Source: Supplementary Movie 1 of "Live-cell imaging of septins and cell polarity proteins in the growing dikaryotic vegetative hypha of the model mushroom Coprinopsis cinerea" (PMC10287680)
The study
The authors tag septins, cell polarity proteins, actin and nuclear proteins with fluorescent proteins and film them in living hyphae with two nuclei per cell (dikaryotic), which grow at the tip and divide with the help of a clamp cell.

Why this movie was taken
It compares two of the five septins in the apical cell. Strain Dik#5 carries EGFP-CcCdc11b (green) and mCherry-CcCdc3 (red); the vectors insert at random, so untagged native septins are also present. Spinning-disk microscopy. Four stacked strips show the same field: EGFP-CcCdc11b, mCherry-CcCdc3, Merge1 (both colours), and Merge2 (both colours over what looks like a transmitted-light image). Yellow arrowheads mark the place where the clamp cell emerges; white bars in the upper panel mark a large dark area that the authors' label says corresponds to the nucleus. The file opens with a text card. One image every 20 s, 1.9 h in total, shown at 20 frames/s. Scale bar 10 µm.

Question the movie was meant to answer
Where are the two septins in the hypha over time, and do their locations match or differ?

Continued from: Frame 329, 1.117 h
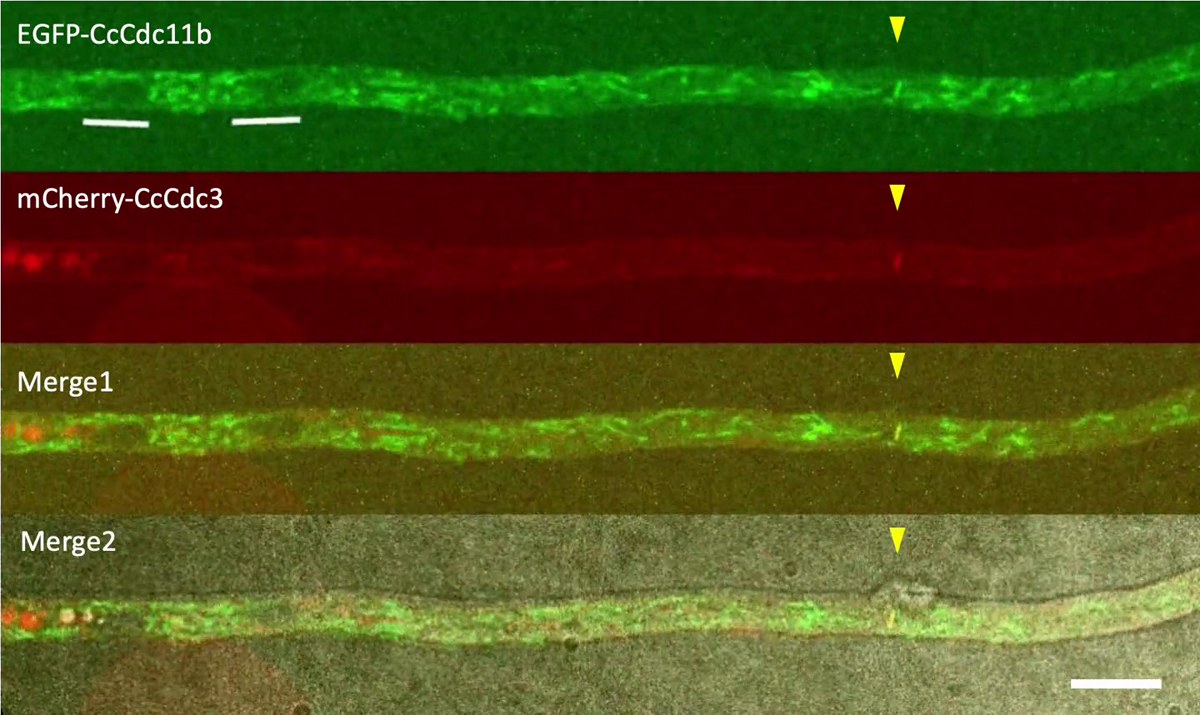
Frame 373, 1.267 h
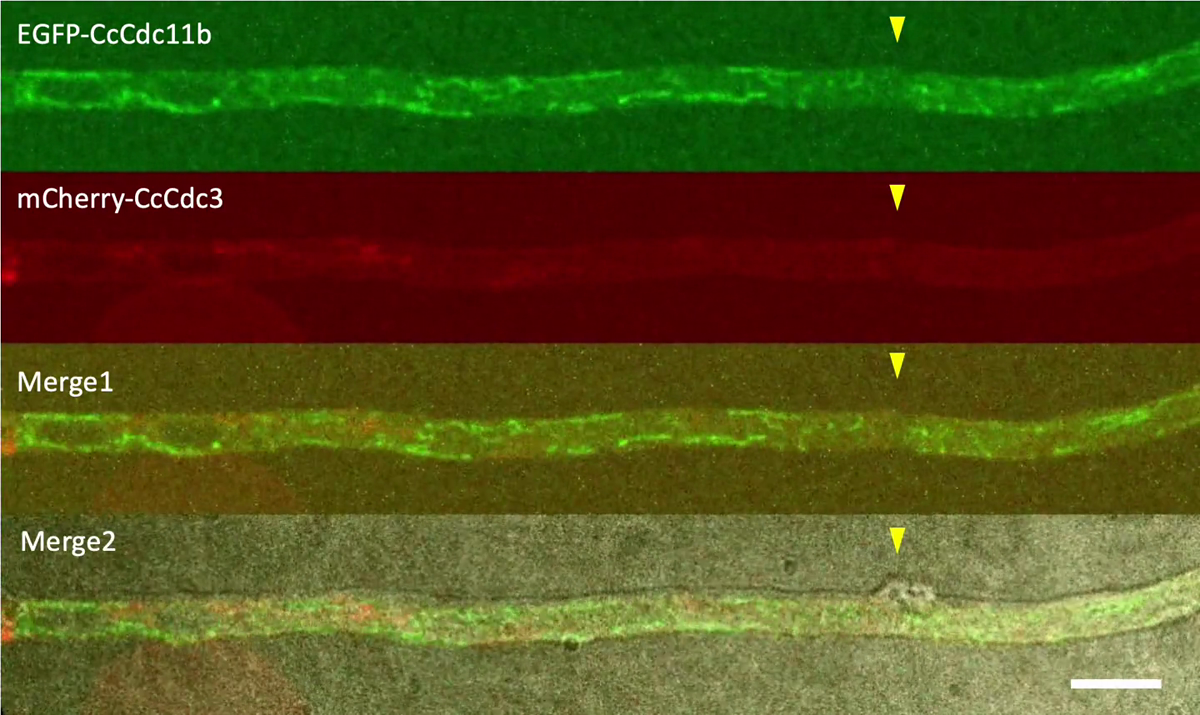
The dikaryon is probably completing its main-hypha septum and dismantling the ring. The bar shared by both septins shrinks to a small central spot within about 2 min. The spot fades in both markers over the next several minutes and is gone for the last 3 min or so. The clamp's outline stays equally sharp, so drift out of focus is an unlikely cause. In all, the ring lasts about 26 min, and its matched loss supports a common, transient division assembly. CcCdc11b-rich cytoplasm now ends abruptly at the site, about 1.5 times brighter on the subapical side, as a new septum might cause, but no cross-wall is resolved. The clamp does not change.

The apical nuclei no longer keep fixed spacing, which weakens my coordinated-positioning reading. The leading nucleus stalls for about 3 min while the second gains about 5 µm, cutting their spacing from 16–17 to about 11 µm. Afterwards the second slows markedly.

CcCdc11b streaks lengthen along the hyphal and nuclear flanks, without comparable CcCdc3, favouring filaments or association with other long structures. mCherry-rich bodies reappear behind the second nucleus, and a strand briefly skirts its flank, fitting a tubular vacuole.

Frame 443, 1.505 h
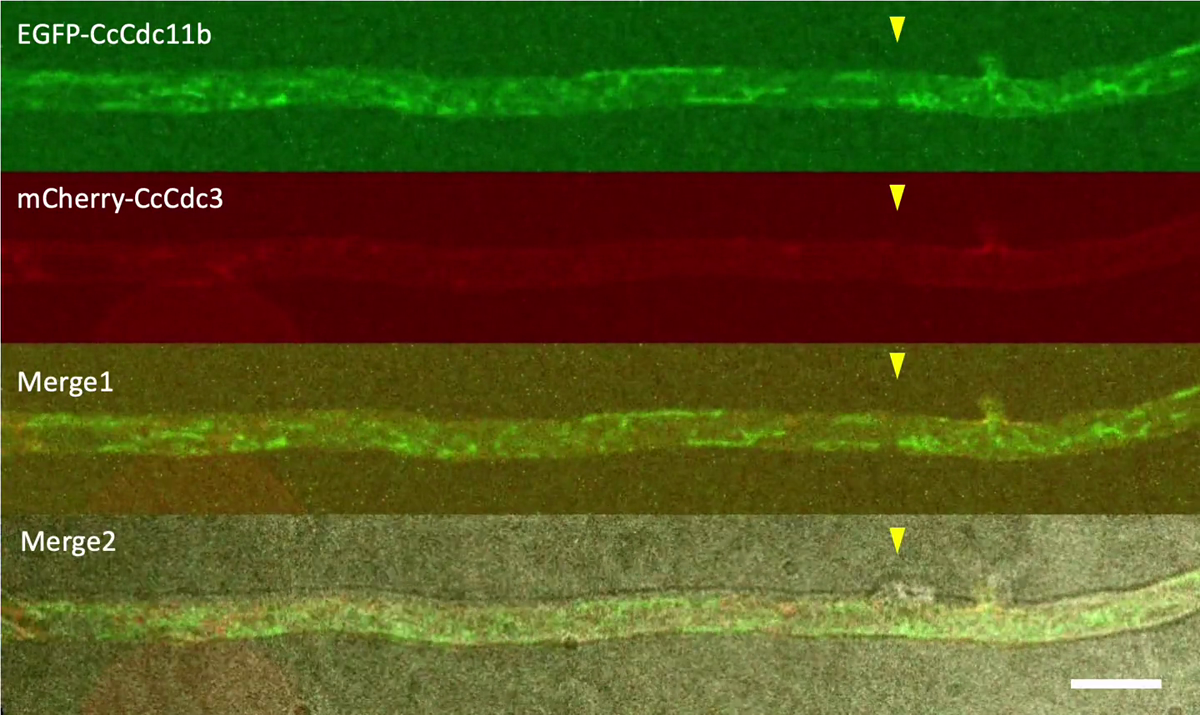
The dikaryon has started a new outgrowth from the subapical cell, probably the peg that C. cinerea sends out to meet the clamp cell. It rises 2 to 3 µm from the clamp-side wall, about 10 µm subapical to the marked site. CcCdc3 and CcCdc11b both gather at the wall there within about a minute of the first bulging, neither clearly ahead of the other. Both septins now label the projection, with CcCdc3 also lining the cortex at its base and CcCdc11b streaks converging there. This new polar site therefore recruits both septins. A lateral branch remains possible, and no contact or fusion with the clamp is visible.

CcCdc11b streaks now reach both sides of the division site but stop at a narrow gap, and the subapical side stays up to almost twice as bright, strengthening the septum inference. CcCdc3 stays low there, so the ring's loss has lasted.

The leading apical nucleus leaves the field. The second's front advances about 9 µm over some 8 min, pauses for about 5 min, then moves on by another 2 to 3 µm, so its apical positioning is slow and intermittent.

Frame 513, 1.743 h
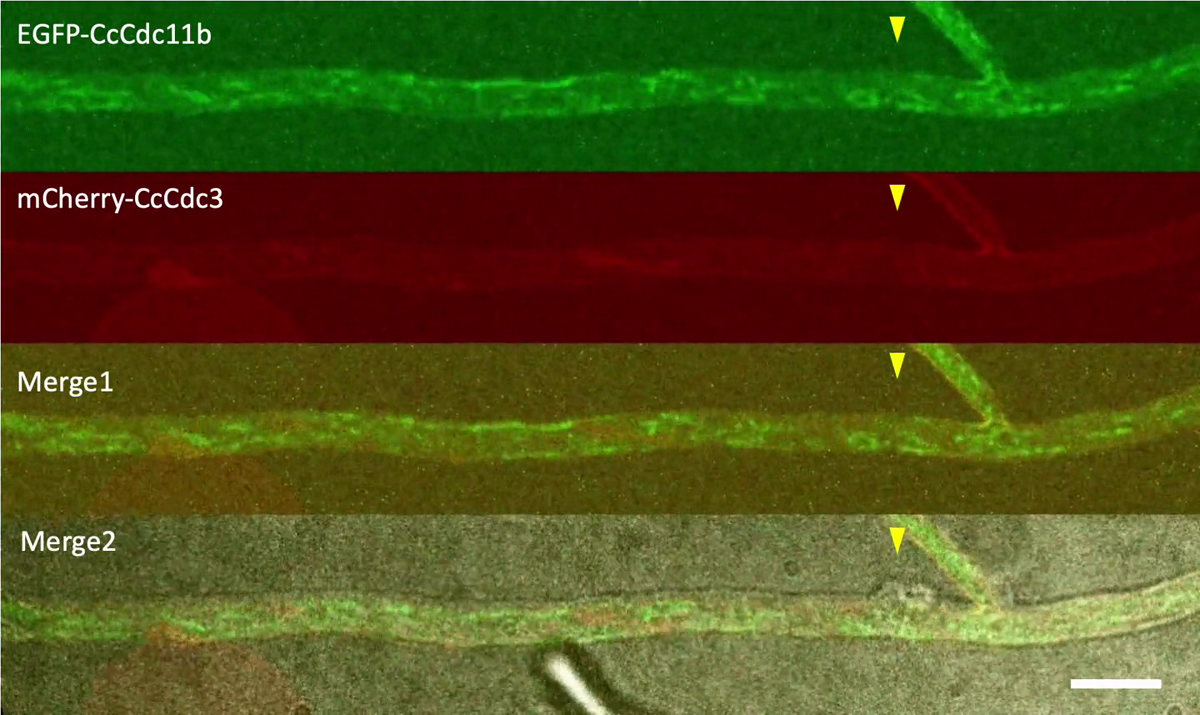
The subapical cell is growing a lateral branch, so my peg reading now looks wrong. The projection elongates from about 3 to 9 µm in 7 min (roughly 0.9 µm/min), angles tipward past the clamp and leaves the field without visible contact or fusion. It keeps a near-constant width of about 3 µm, as a polarised hypha does.

The two septins enter the branch but arrange differently. CcCdc3 lines both flanks and the neck, whereas CcCdc11b mainly fills the interior with streaks and puncta, overlapping CcCdc3 most clearly at the neck. A septin assembly there probably stabilises the curved membrane, as proposed for branch bases in other fungi, though a complete collar is not resolved.

The CcCdc11b gap at the division site becomes less distinct, so it supports a septum less strongly, and the shared ring does not return. The clamp stays small, with no visible fusion. A refractile object advancing from below is probably another hypha's tip, out of focus.

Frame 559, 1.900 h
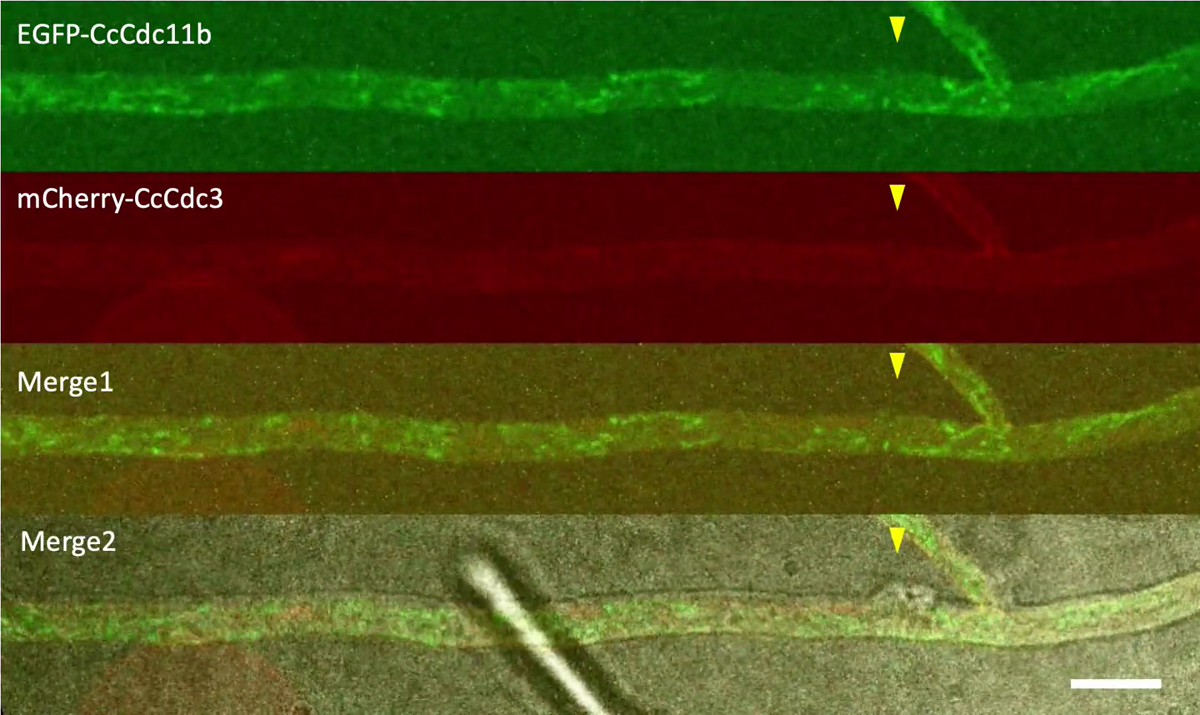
The system has settled after division: the branch stays open and the CcCdc11b streaks keep reorganising, with no return of the shared septation ring. The branch's CcCdc3 lining dims only slightly, by about 15% along both flanks and neck, and both remain visible; CcCdc11b streaks from the clamp side converge at the neck. The septin assembly may be thinning as growth moves further away, although bleaching or focus could also dim so faint a signal.

Along the hypha, CcCdc11b streaks break into shorter pieces and regroup within minutes, without comparable CcCdc3. They are therefore dynamic structures, whether filaments or CcCdc11b on moving organelles.

The clamp stays small, with no visible fusion, so nuclear transfer remains unseen. The second hypha's tip, still out of focus, advances roughly 13 µm across this one without visible septin recruitment or contact response, so it probably passes at another depth.

Across the movie, the septins match best at the division site and branch neck, only partly at the apex, where CcCdc11b is barely above the cytoplasm, and differ in the streaks.

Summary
The dikaryon's apical cell extends at its tip, brings its nuclear pair to the future clamp site, grows a clamp there, then divides. The apex grows at about 1.4–2 µm/min under a CcCdc3 cap (0.102–0.456 h). The nuclei move tipward independently, reach the site by 0.347–0.375 h and are paired there by 0.565 h as one CcCdc11b-excluding region. The clamp begins as a bump near 0.54 h, with CcCdc3 brightening along the cortex at its base, and stops growing by about 0.75 h at 2 µm high. CcCdc11b then fills the nuclear region, and two presumed daughters travel tipward from about 0.85–0.88 h, slowing after 0.964 h. Mitosis itself is inferred.

Both septins arrive together at the division site at about 0.81 h. CcCdc3 marks a ring about 4 µm wide that holds its width for some 7 min, constricts from about 0.92 h to one short bar by 1.07–1.117 h, shrinks to a spot and disappears by about 1.23 h, roughly 26 min in all. A closing septum is the likely cause, although no cross-wall is resolved. The subapical cell later forms a septin-marked lateral branch (1.505–1.900 h). Clamp fusion and nuclear transfer are not seen.

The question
The movie answers this partly. The septins match best in the constricting ring (about 0.81–1.22 h) and at the branch neck (1.505–1.900 h). At the apex the match is partial: CcCdc3 is more than twice as bright in the cap as behind it, CcCdc11b only 15–20% brighter (0.102–0.456 h). They differ elsewhere. CcCdc3 outlines the cortex, whereas CcCdc11b fills the cytoplasm and forms puncta and long streaks without comparable CcCdc3 (1.022 and 1.900 h). The mCherry-rich bodies (0.320 and 0.565 h) are probably vacuoles, so they are weak evidence of a septin difference. Faint CcCdc3, random insertion, native septins and the single hypha limit the conclusion; CcCdc3 in streaks could be below detection.

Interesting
1. CcCdc11b streaks, present beside the nuclei from about 0.27 h, become extensive around division and keep breaking and regrouping. In the same study's film of CcCdc11a with CcCdc3, both line the cortex, clamp and ring without such streaks. In Aspergillus nidulans, tagged Cdc11 and Cdc3 orthologs both form rings, bars and filaments, and distinct septin polymers coexist (PMC3963935). The streaks could be filaments with little CcCdc3, or CcCdc11b on microtubules or organelles. I am confident of the difference, unsure of its nature. Co-imaging tubulin, applying benomyl and swapping the tags would test this.

2. The leading nucleus reaches the site about 10 min before the clamp bump appears (0.347 to about 0.54 h). The nuclei may help position the clamp, or both may follow an earlier cue. The order is fairly sure for this cell, the cause is not. Displacing nuclei with optical tweezers or dynein mutants, with labelled nuclei and polarity markers, would separate these.

3. The branch arises about 10 µm subapical to a small clamp that shows no fusion, some 40 min after the clamp stops growing. An ordinary branch is more likely, since outgrowths also appear beside older clamps in the study's other films, but a peg that missed its clamp is possible; low confidence. Filming many clamps, pheromone-receptor mutants and lower light doses would help, since imaging stress could also stall the clamp.

